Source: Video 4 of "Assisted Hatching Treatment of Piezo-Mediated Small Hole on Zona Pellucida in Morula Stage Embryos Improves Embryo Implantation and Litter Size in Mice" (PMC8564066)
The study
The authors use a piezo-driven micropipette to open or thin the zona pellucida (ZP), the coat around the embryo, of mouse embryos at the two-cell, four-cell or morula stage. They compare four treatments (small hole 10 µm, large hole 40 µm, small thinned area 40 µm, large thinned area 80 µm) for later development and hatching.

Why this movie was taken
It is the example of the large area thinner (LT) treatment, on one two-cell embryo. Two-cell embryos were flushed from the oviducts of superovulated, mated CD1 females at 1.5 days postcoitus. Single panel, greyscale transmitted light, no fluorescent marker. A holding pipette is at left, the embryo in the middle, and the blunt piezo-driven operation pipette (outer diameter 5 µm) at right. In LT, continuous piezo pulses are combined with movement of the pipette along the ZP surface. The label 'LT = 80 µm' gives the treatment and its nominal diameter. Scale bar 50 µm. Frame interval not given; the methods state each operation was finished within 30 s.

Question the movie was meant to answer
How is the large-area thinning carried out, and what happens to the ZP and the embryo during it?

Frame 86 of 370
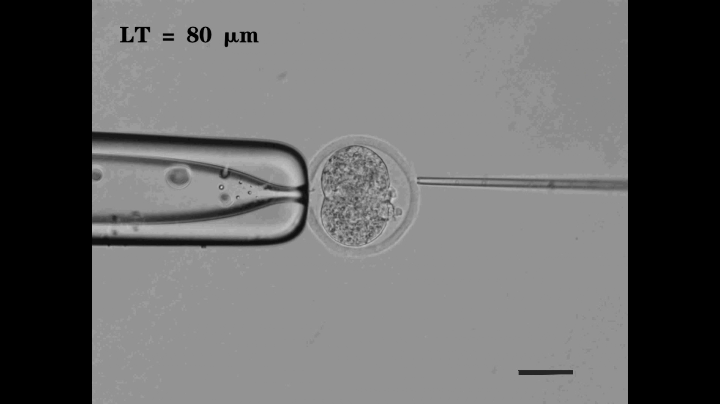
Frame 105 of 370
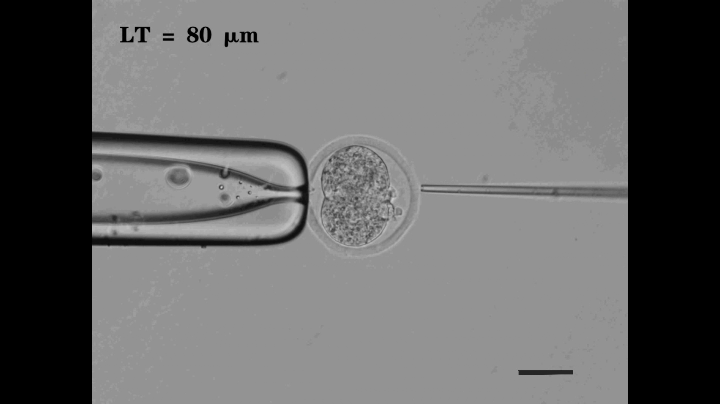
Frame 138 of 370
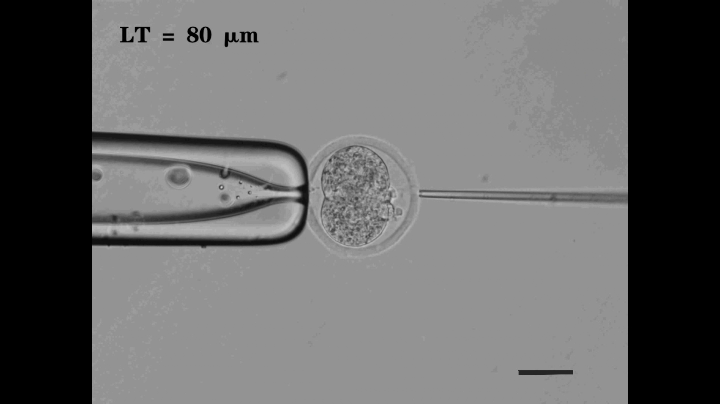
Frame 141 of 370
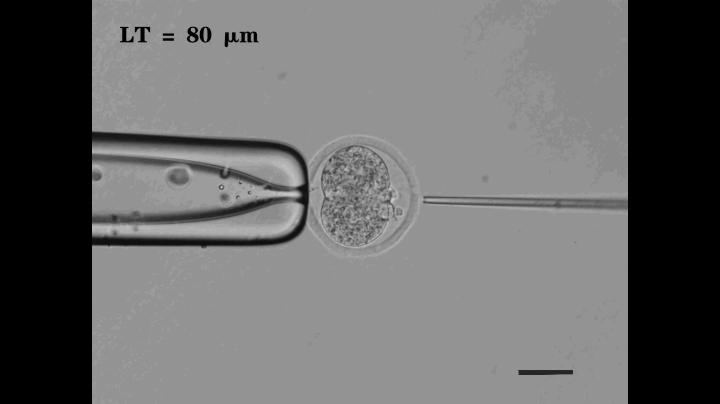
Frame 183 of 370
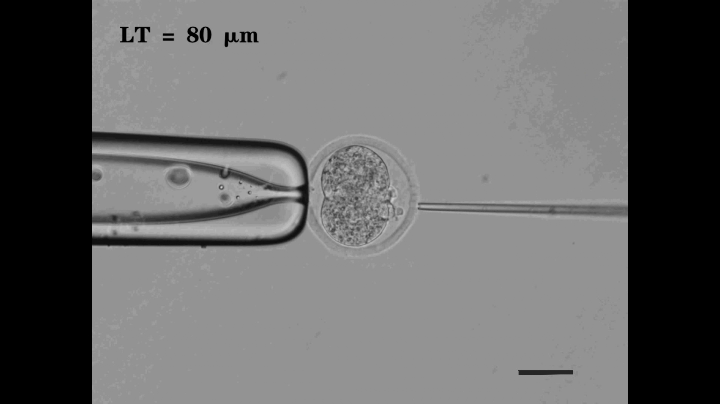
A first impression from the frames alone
A tip confined to the outer 1–2 µm leaves a lasting pale, radially streaked change through most of the coat's depth. Seen: as the tip arrives, plain gel becomes paler and crossed by dark radial streaks. The boundary advances with the tip, and the change outlasts contact through frame 368, while coat away from the sweep stays plain. Established: mouse ZP is layered, with inner fibrils running radially (PMC8391237, cited in the notes). Inference: vibration may bunch or part inner fibrils, or open radial clefts, so the treatment may restructure and weaken the coat beyond the layer it touches. Alternatives are refraction by a roughened outer face, or gel just above or below the focal plane. Persistence argues against elastic denting or the tip's shadow, but not against roughening.

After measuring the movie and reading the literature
Coat thinning leaves a deeper lasting mark
In one mouse embryo, a vibrating glass tip meant to thin only the outside of the egg coat leaves lasting pale patches and dark lines deeper in the coat, but one other embryo thinned in the same way shows no such lines and the cause cannot be read from this movie.

The zona pellucida is a soft coat about 10 pixels thick in this movie. Large-area thinning should shave its outer face, and the source figure draws it so. The first reader saw a lasting, pale, streaked change through most of the depth.

First, the limits. This is one embryo in one focal plane. The tests that would settle the matter - focus stacks, electron microscopy, a sweep without pulses - cannot be run on it. In the only other thinning embryo the streaks are absent, so the count is 1 of 2.

Within this embryo the change is real. The inner coat in the swept arc became up to 5 grey levels paler, contrast along the arc rose from 1.7 to 3.8, and it stayed so after withdrawal; coat on both sides gained none. A clear step coincided with the tip in 10 of 20 small sectors, against 0 of 50 control sectors. Drift and compression blocks do not explain this.

Three details change. Strong streaks occupy only the first half of the sweep. In the second half the tip cut up to 5.5 pixels deep, so it was not confined to the outer 1-2 um, yet there the coat paled with little streaking. And only two dark lines are clearly new; another was there before.

I first thought that each stop of the tip stamped its footprint, leaving uncut walls. Measurement went against this: paling does not follow where the tip dwelled, the two new lines are darker than the original coat, spacing is irregular, and a control arc shows a similar repeat.

The hole movies divide. The large-hole embryo ends with similar lines in its drilled arc, some on earlier lines; the small-hole embryo shows none after full penetration. Streaks are therefore not a reliable sign of a hole. Hatching data agree: thinned embryos hatch at 96 h like controls, 9.9 against 8.5 %. Specks in the inner space also move in the unstreaked thinning embryo.

The reading left is modest: the pulsed tip can irreversibly disturb coat inward of itself. Lasting filament deformation under local force is described for bovine zona. Refraction by a grooved outer face, or coat out of focus, remains possible. Bunching of radial fibrils is untested; the coat is layered, but here radial and pipette directions nearly coincide.

The paper does not describe the pattern, and searches found none. It is a real mark in one embryo, with cause and true depth unknown.

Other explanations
1. Light refracted or scattered by a grooved outer face, inner coat normal (about 0.30). For: the outer rim dims (-1.6 to -2.7 in most swept sectors); streaks need not match dwell. Against: contrast rises in the inner band but not in the outer (1.3->0.7 at -25..-10; 1.4->1.5 at -10..5), and is weak where the face was cut deepest. Not excluded.
2. Altered coat above or below focus seen in projection (about 0.17). For: the tip may be off the equator, so that apparent shallow contact looks deep. Against: tip and patch edges look sharp. Not tested.
3. Radial fibril bunching or clefts specifically, as first proposed (about 0.05). For: inner and outer fibrils differ in orientation; new dark lines are darker than before. Against: at the streaked angles, radial and pipette-axis directions nearly coincide, so orientation says nothing; 0 of 1 in ST.
4. Video compression (about 0.03). Against: no grid in the coat, 0 of 50 control bins with steps.
5. Elastic dent, tip halo, drift: rejected; change persists 20+ frames after withdrawal, drift 0.2 px or less.

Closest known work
Nearest opened: PMC3458926 (opened, passages): bovine zona; inner and outer layers measured by force microscopy with electron microscopy, and local stress said to cause elastic or irreversible plastic filament deformation. Same: lasting change of coat filaments from local force. Differs: bovine, nanometre indentation, no piezo, no light-microscope streaks.
PMC8564066 (opened): source; piezo thinning described, no internal change.
PMC12401136 (opened, passages): piezo pulses during zona drilling may affect the bovine egg cell away from the tip; not the coat.
PMC3606362 (opened, passages): laser thinning to 90 % depth against full opening in mouse; outcomes only.
PMC8391237 (opened, passages): fibril layering of mouse zona; no treatment.
Nakayama 1998/1999 (piezo carving of zona) known only through the source's citation. Left as new: one live example of a mark inward of a piezo-thinning tip.

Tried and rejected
Tip-footprint model: dwell against paling r = -0.08 (early), 0.16 (late), -0.04 (all); rejected. Tip-width spacing: 7-11.5 deg, partly on pre-existing lines, similar repeat in a control arc; not used as evidence. Uncut-wall idea: two main lines are darker than before; rejected for those. Specks entering the perivitelline space as proof of a breach: temporal SD rises in LT (1.3 to about 2.2) but also in unstreaked ST (0.74 to about 1.5); dropped. Spatial SD there uninformative. Thickness by edge detection too noisy, and spoiled by debris at 60-80 deg. Codec grid and drift: negative. Pulses-off control: tip rested about 1 px deep around frames 41-76 before the first large step, but the pulse state is unknown.

